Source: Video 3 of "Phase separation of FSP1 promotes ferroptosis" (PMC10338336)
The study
FSP1 protects cells from ferroptosis, a cell death driven by lipid peroxidation, alongside a separate protective enzyme, GPX4. The authors screened small molecules for FSP1 inhibitors, chose icFSP1, and study how it acts on human FSP1 in cells, in the test tube and in mouse tumours.

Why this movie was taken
It is part of the live imaging of FSP1 during icFSP1 treatment. The cells are Pfa1 mouse immortalized fibroblasts with wild-type Gpx4, stably overexpressing human FSP1 fused to EGFP and a Strep tag. The single greyscale panel shows fluorescence of this fusion, so brightness reports where FSP1 is; no other marker is named. Recording starts before 2.5 µM icFSP1 is added and continues after. The printed clock runs from 00:0-5 to 05:50; its units are not labelled, but hours:minutes is likely (from 5 min before to 350 min after time zero). Scale bar 10 µm.

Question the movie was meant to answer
Does the distribution of FSP1 in the cell change after icFSP1 is added, and if so, how and when?

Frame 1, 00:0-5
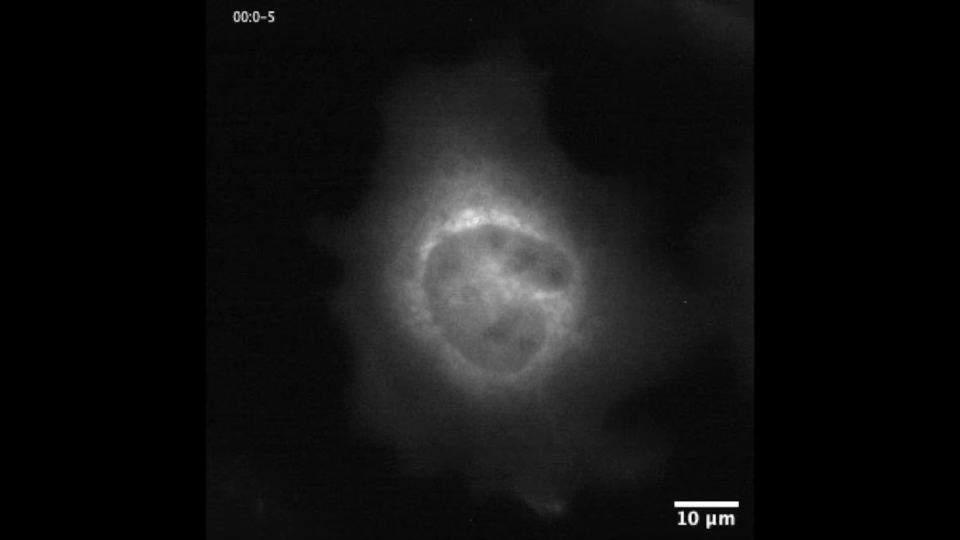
This fibroblast carries human FSP1 fused to EGFP, an enzyme that other work shows uses NAD(P)H to reduce coenzyme Q10 and vitamin K to radical-trapping antioxidants, which halt lipid peroxidation in membranes. In other cells FSP1 works at membranes, held there by an N-terminal myristoyl anchor. GPX4, still intact here, detoxifies lipid hydroperoxides by a separate route, so blocking FSP1 alone need not kill the cell. The experiment will ask whether icFSP1 changes where FSP1 resides.

Five minutes before the compound, FSP1 is spread continuously through the cytoplasm and out into the thin, flat periphery. It is richest around the nucleus, in a mottled band that thickens into a cap on one side and fills the deep nuclear indentation. This pattern probably combines ER and perhaps Golgi membranes with a soluble pool, though no organelle marker confirms it, and the greater thickness of the cell centre also brightens this widefield-like image. The nucleus is dimmer, with still darker patches that are probably nucleoli; its apparent signal may be partly cytoplasm above and below it. The cell is well spread, without blebs or swelling, and FSP1 forms no distinct round condensed bodies, which sets the baseline for the drug response.

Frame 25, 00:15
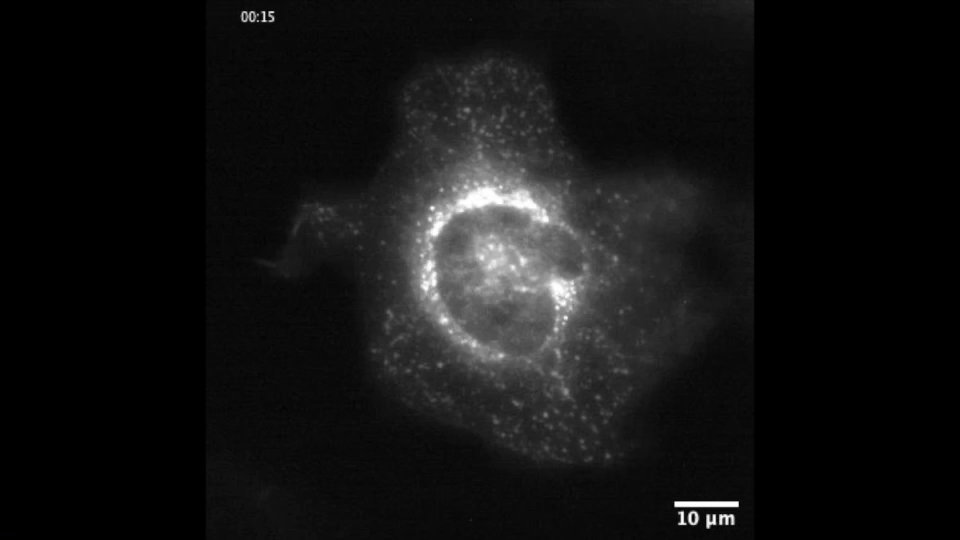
FSP1 is now leaving its diffuse distribution and gathering into many small foci, within about 15 minutes if clock zero marks icFSP1 addition and the units are hours:minutes. The change starts after a lag: FSP1 stays continuous through 00:05, a few grains appear beside the nucleus at 00:10, and by 00:15 discrete puncta fill the perinuclear band and dot the thin periphery.

Such rapid, cell-wide onset suggests that existing FSP1 is redistributing, since new synthesis would be slower. Probably drug-bound FSP1 self-associates once a threshold is crossed, nucleating condensates at many sites; aggregation or recruitment to vesicles or lipid droplets remains possible. Sharper focus may exaggerate the contrast, but the fairly sharp view at 00:00 showed no such puncta. The haze between puncta and over the nucleus weakens relative to them, consistent with a draining soluble pool. Spots over the nucleus may lie in overlying cytoplasm. The cell remains spread and extends a side protrusion, without blebbing, so relocalization precedes any visible death.

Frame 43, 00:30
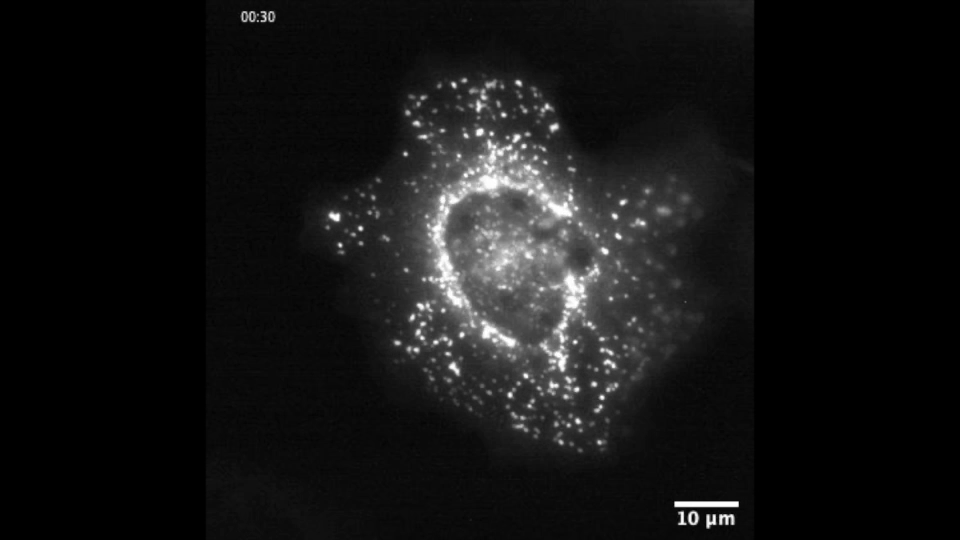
FSP1 has moved from forming foci to growing them: the foci multiply until 00:20, then stay similarly numerous while many brighten into bodies up to about 1 µm across. In the outer parts of the cell a typical focus roughly doubles in brightness between 00:15 and 00:30. The faint signal over a nucleolus-like patch falls by about a fifth meanwhile, yet the field as a whole does not fade, so bleaching is a poor explanation and the foci are probably drawing in dilute FSP1. Between the peripheral bodies the signal had already dropped by 00:15 and falls no further; glow from the bodies could hide continued draining there.

Peripheral foci also become more widely spaced, and those in the side protrusion gather into a brighter cluster. This fits coarsening of condensates by fusion or by exchange from small to large ones, but frames five minutes apart do not let me follow individual mergers, and clustered vesicles could look similar. The perinuclear band breaks up into grains too, so the membrane-rich pool appears to be involved, although crowding there hides single bodies. Along the upper margin the outermost bodies already lie 2–3 µm further in by 00:30, so inward movement begins almost as soon as they form.

The protrusion's thin ruffled tip withdraws by 00:20, but the cell stays spread without blebs. Losing FSP1 from membranes would probably weaken its lipid protection, which this movie does not measure.

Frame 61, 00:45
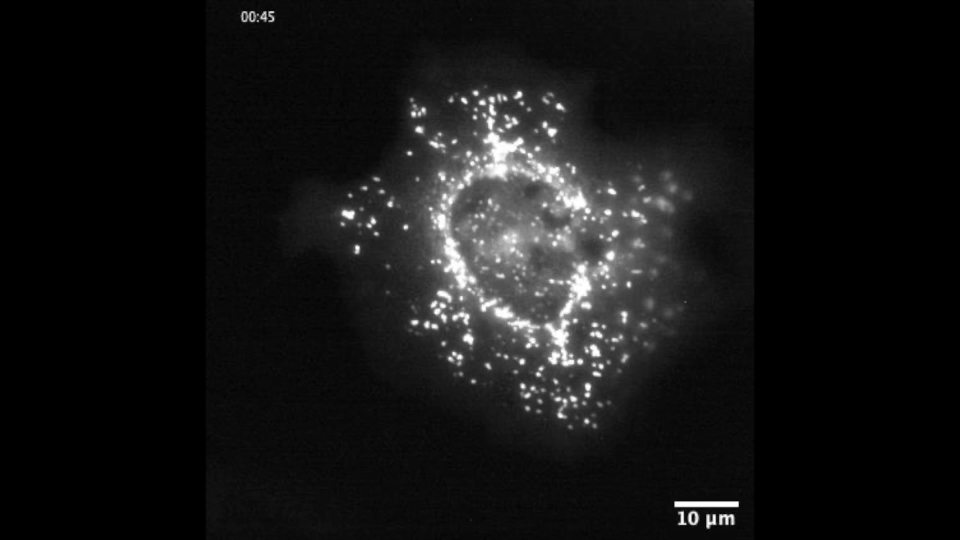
FSP1 is still condensing, but now mostly by coarsening: from 00:30 to 00:45 the fine specks become fewer, larger and brighter bodies, and the area they fill to saturation about doubles, mostly after 00:35. The dim signal between them and over the nucleolus-like patch does not measurably fall further, so either most of the readily drained FSP1 has gone or glow from the bodies hides the rest. The perinuclear band also breaks into thick clumps, so FSP1 there keeps shifting into bodies. Neighbours sit in touching pairs and chains, which could be fusing droplets or clustered particles that stay separate; saturation may exaggerate their size. I see no clear rounding after contact, so their fluidity is unresolved.

The outermost bodies also shift about 2–3 µm inward at several edges, even as the cell spreads a thin, fan-shaped lamella from the side protrusion by 00:40. The bodies stay out of this dim sheet, so whole-cell shrinkage does not explain their retreat. Their pace, about 0.1–0.2 µm per minute, lies within the range reported for actin flow in the lamellum of other cells (PMC2535565), so actin retrograde flow is a good candidate, though microtubule-based transport remains possible. The cell still extends its edge without blebbing, showing that extensive FSP1 condensation is compatible with active motility at this stage.

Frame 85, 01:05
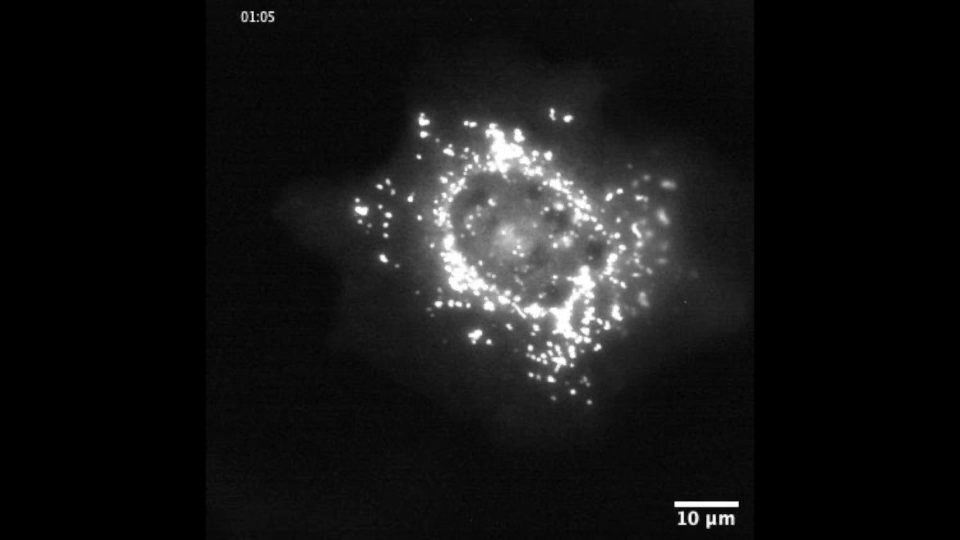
FSP1 bodies are now being gathered toward the nucleus, while the cell keeps its spread footprint. From 00:45 to 01:05 the outer bodies on the upper and lower sides move about 3–5 µm inward. Groups beside the nucleus merge with the perinuclear band into thick, irregular clumps, most strongly between 01:00 and 01:05. The dim cell margin does not follow: the side protrusion ruffles around 00:55 and reaches slightly farther out by 01:05, and a lamella widens on the opposite side. This strengthens the case for internal transport over cell shrinkage.

Bodies converge from several sides rather than on one point, which would suit actin retrograde flow or retraction of ER to which they may be attached; dynein transport is also possible. Coarsening continues, with fewer fine specks over the nucleus. Contacting bodies still form lumpy chains rather than clearly rounding up, so they may fuse slowly or merely adhere. I see no blebbing or swelling.

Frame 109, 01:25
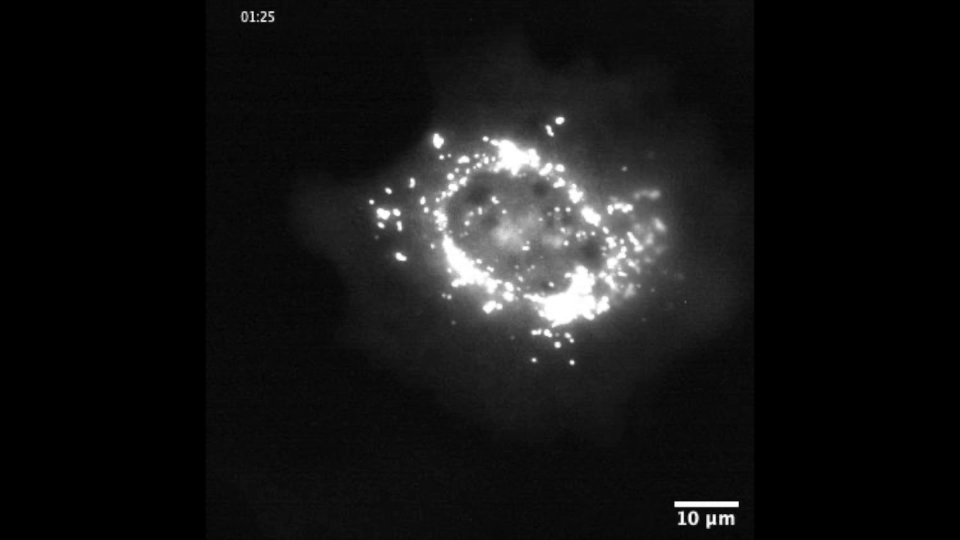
FSP1 bodies keep moving inward and are now packing into a few large perinuclear masses. From 01:05 to 01:25, the lower group travels about 5–6 µm and joins a dense clump against the nucleus, while a bar on the left flank and a cap above also compact. Movement is slower on the right and upper right, so the inward pull is uneven.

The protrusion's tip withdraws about 2–3 µm, and its bodies retreat with it, but the upper lamella advances as bodies below it move in. Internal transport therefore still explains the gathering better than whole-cell shrinkage. With several masses persisting, the pattern does not yet resemble dynein-driven collection at one centrosomal site, although the lower mass now dominates.

Some bodies do appear to coalesce: a pair at the upper left becomes one compact oval by 01:10 and remains so. This favours slow, viscous fusion, though tight adhesion below the resolution limit could look the same. Saturation hides whether the large masses are fused or crowded. No blebbing is visible.

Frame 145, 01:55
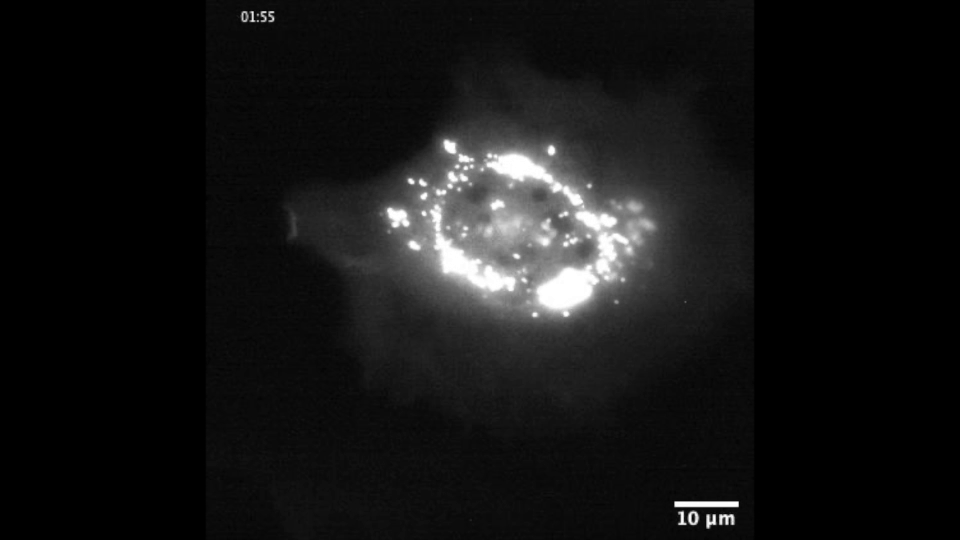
FSP1 bodies are now consolidating as well as gathering: between 01:25 and 01:55 the lobed mass below the nucleus takes in nearby bodies by about 01:35, then loses its projections and rounds into a smooth oval of about 9 × 6 µm. Contraction toward a smooth outline is what surface tension would do to a viscous, fusing condensate, so this is the clearest sign yet of liquid-like behaviour. Saturation still leaves tight packing of separate particles, or enclosure by membrane, as alternatives.

Elsewhere, contacts stay lumpier. The left-flank clumps join into a bar, and the cap above the nucleus stretches into a smoother arc along the rim. Two outlying bodies below travel about 7 µm inward without joining the mass, while the group on the right remains scattered.

The protrusion still ruffles and reaches about as far out as before, and I see no blebbing. Inward transport therefore continues in a motile, spread cell, still toward several perinuclear sites.

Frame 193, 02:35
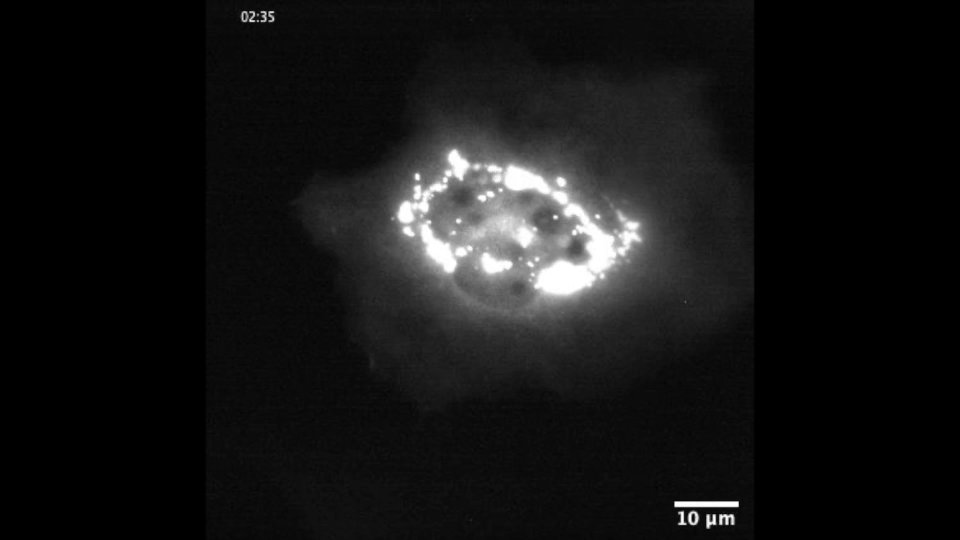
FSP1 bodies are still drawing in, and those below the nucleus now slide over or under it instead of stopping at its edge. Between 01:55 and 02:35 the lower-left part of the ring moves another 2–3 µm inward, while the outer edge of the nucleus there holds its place to within about 1 µm. A dark, probably nucleolar patch stays equally far from that edge and shifts only 2–3 µm sideways. The rounded part of the nucleus that comes into view from about 02:05 has therefore most likely been uncovered by the retreating bodies, not pushed out between them; glare, focus or slight nuclear rotation may contribute. Bodies crossing the nuclear edge in this way are probably pulled by something that spans the nucleus, such as actin cables over it, or lie in membranes that do.

The left-flank bar separates by 02:00–02:05, and its inner part becomes a compact lump over the nucleus, so the contacts that built the bar were at least partly adhesion, not full fusion. The large mass also flattens instead of rounding further, weakening the case that surface tension alone shaped it.

On the right, scattered bodies thicken into a dense band that now abuts that mass, while left outliers move 1–3 µm inward. The lower margin of the cell withdraws about 5 µm and the protrusion narrows after ruffling, but the cell remains broadly spread, without blebs.

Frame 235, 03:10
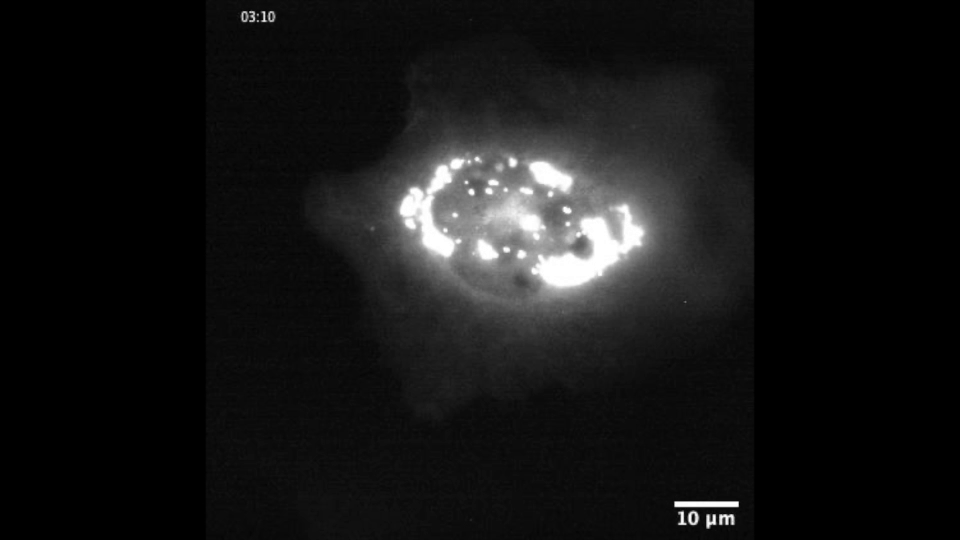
FSP1 is now consolidating into fewer, larger perinuclear masses, with little further long-range transport. Along the upper-right side of the nucleus, the chain linking the cap to the right-hand band thins and parts at about 02:50–02:55. The gap then widens to roughly 6 µm by 03:10, as material draws into the masses on either side. The right band and lower mass become one crescent-shaped body, while an outlying body at the upper left settles onto the rim by 02:50 and the left-flank bodies join into a smoother arc.

Such breakup and take-up by neighbours fits cohesive, slowly flowing condensates, although cytoskeletal pulling on a chain of stuck particles could do the same. The crescent stays irregular rather than rounding, so the material is probably very viscous or gel-like, or is confined against the nucleus.

The part of the nucleus left uncovered below the bodies stays about the same size. The protrusion's tip withdraws about 2 µm and the lower-left margin also retracts, but the cell remains spread and unblebbed.

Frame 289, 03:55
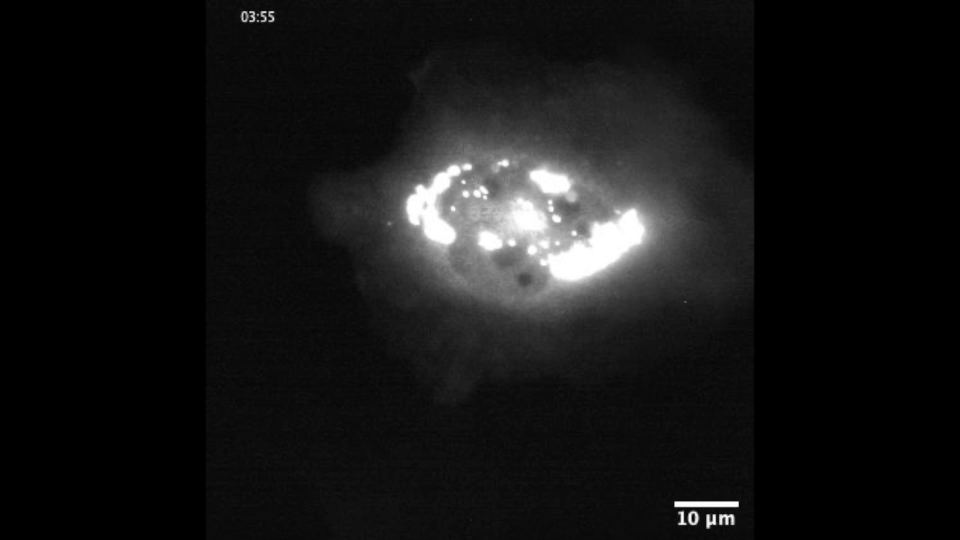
FSP1 is now compacting within masses that already exist, with little further long-range gathering. The crescent beside the nucleus changes most: its inward-facing notch fills and the open loop at its outer end closes, mainly between 03:15 and 03:40. Its lower tip draws back about 2–3 µm, leaving a few small bodies behind, and by 03:55 FSP1 forms a thick bar roughly 18 µm long. On the opposite flank, the outlying cluster presses into the arc. A hazy clump over the middle of the nucleus also brightens and roughly doubles in area, either by taking up small bodies nearby or by coming nearer to focus.

Closing gaps and shortening projections fit a cohesive material that minimizes its surface very slowly, although cytoskeletal squeezing of packed particles could do the same. The bar's persistent elongation and lumpy inner edge again suggest a very viscous or gel-like state, or confinement along the nucleus. Saturation hides whether its interior is continuous.

The uncovered lower part of the nucleus persists, and its dark patches stand out more, possibly through focus. The lower-left margin withdraws another 2–3 µm and the upper margins recede slightly, but the cell remains attached and unblebbed, so this modest retraction does not indicate death.

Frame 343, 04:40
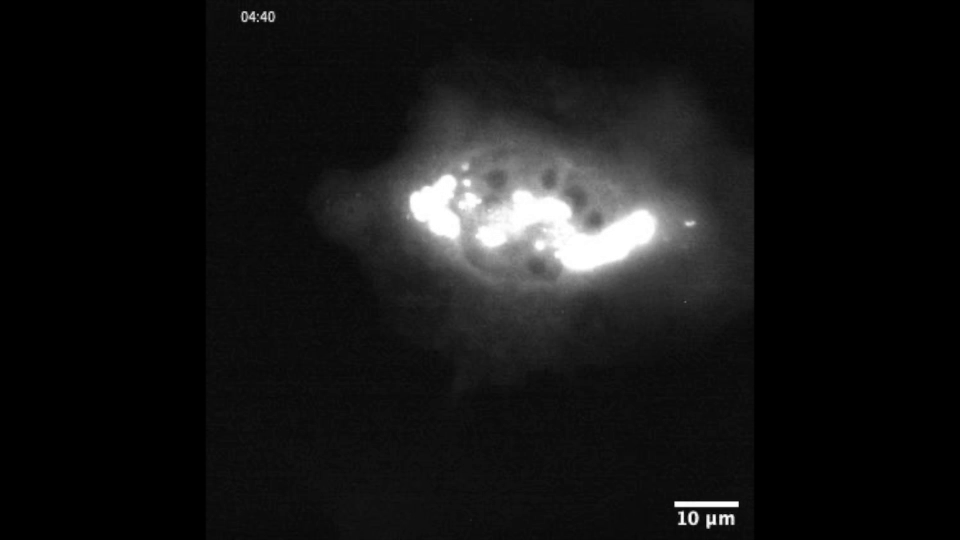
FSP1 is consolidating across the nucleus as well as around it. Between 03:55 and 04:40 the upper mass travels about 4 µm toward the cell centre, touches the central clump by about 04:15 and forms one lobed body with it. This move uncovers another dark, probably nucleolar patch, so that mass too must lie over or under the nucleus, or in a fold of it. The nucleus and its lower edge shift about 2 µm the opposite way, so opposing cytoskeletal forces are more likely than whole-cell drift.

The right-hand bar loses its spiky edge by about 04:15, and the left arc closes its gaps into a compact lump. Such smoothing again fits slow, viscous coalescence, though saturation could hide packed particles.

A small elongated body appears beyond the bar from about 04:25; it may be newly condensed, shed or simply entering focus. The side protrusion still ruffles, and no blebs form.

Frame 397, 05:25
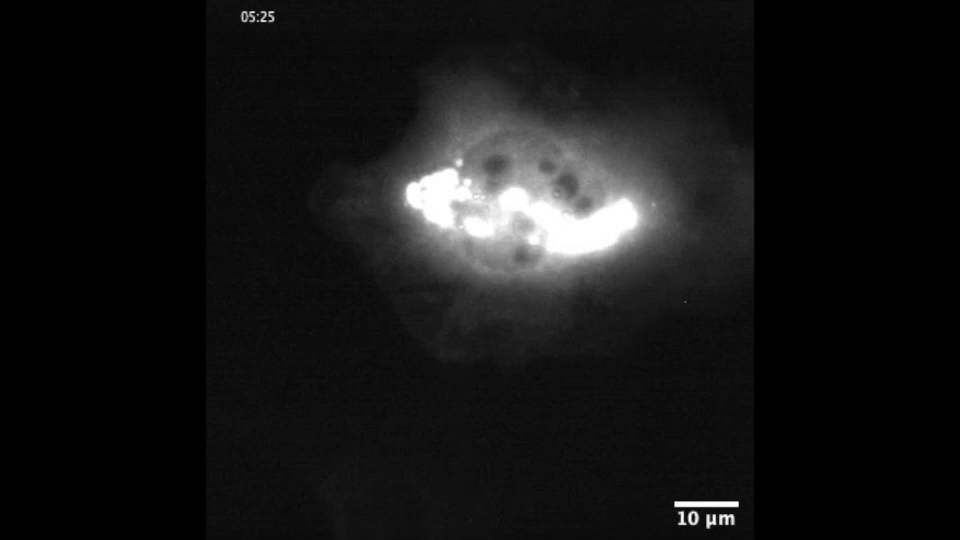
FSP1 is merging across its last large gap: between 04:40 and about 05:00 the central body's inner part joins the long bar, and the granular material between them gives way to one continuous mass. Meanwhile its far lobe necks down into a rounded ball about 4-5 µm wide by 05:15-05:25, still close to the mass. Rounding beside merging fits slow, surface-tension-driven flow, but the bar keeps its bent shape, so the material remains stiff or confined, and saturation may hide packed particles.

The bar moves about 3 µm, but the nucleoli-like patches shift roughly 2 µm in a similar direction, so much of this is travel with the nucleus, as if the masses are mechanically coupled to it. The small body beyond the bar travels inward about 6 µm while fading, favouring residual inward transport over shedding. Bodies on the left flank also pack closer.

The lower margin's pointed tip retracts into a smooth, fan-like edge, and the cell remains spread, without blebs.

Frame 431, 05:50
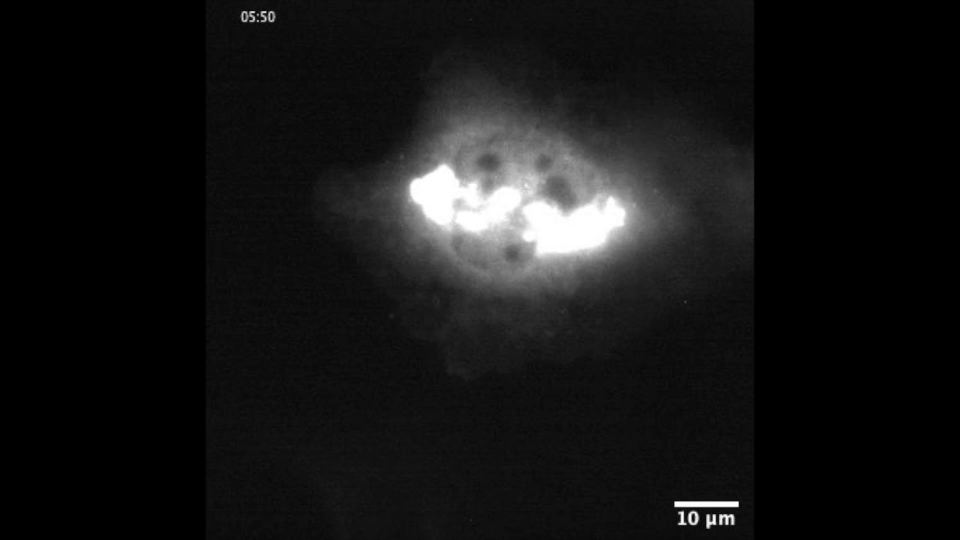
FSP1 is still rearranging within three large masses over the nucleus at the end of the recording, and compaction now outweighs new condensation. The rounded central ball stretches toward the clump beside it from about 05:35, and by 05:50 the two form one lobed body, while a narrow gap stays or reopens between the ball and the long bar. The left-flank grains pack into a smoother lump, and the bar's outer end draws in about 2 µm but turns knobby. Smoothing in one place and roughening in another again suggests stiff, sticky material, probably still being pushed by the cytoskeleton or nucleus. Saturation hides true fusion.

One nucleolus-like patch merges with its neighbour or slips behind the bar.

The lower margin pushes out 2–3 µm as a narrower lobe, so the cell remains attached, motile and unblebbed, although its visible footprint is now about a fifth smaller than at the start. FSP1 has thus gone from diffuse to perinuclear masses without visible death. This movie alone has no untreated control with which to attribute the change to icFSP1.

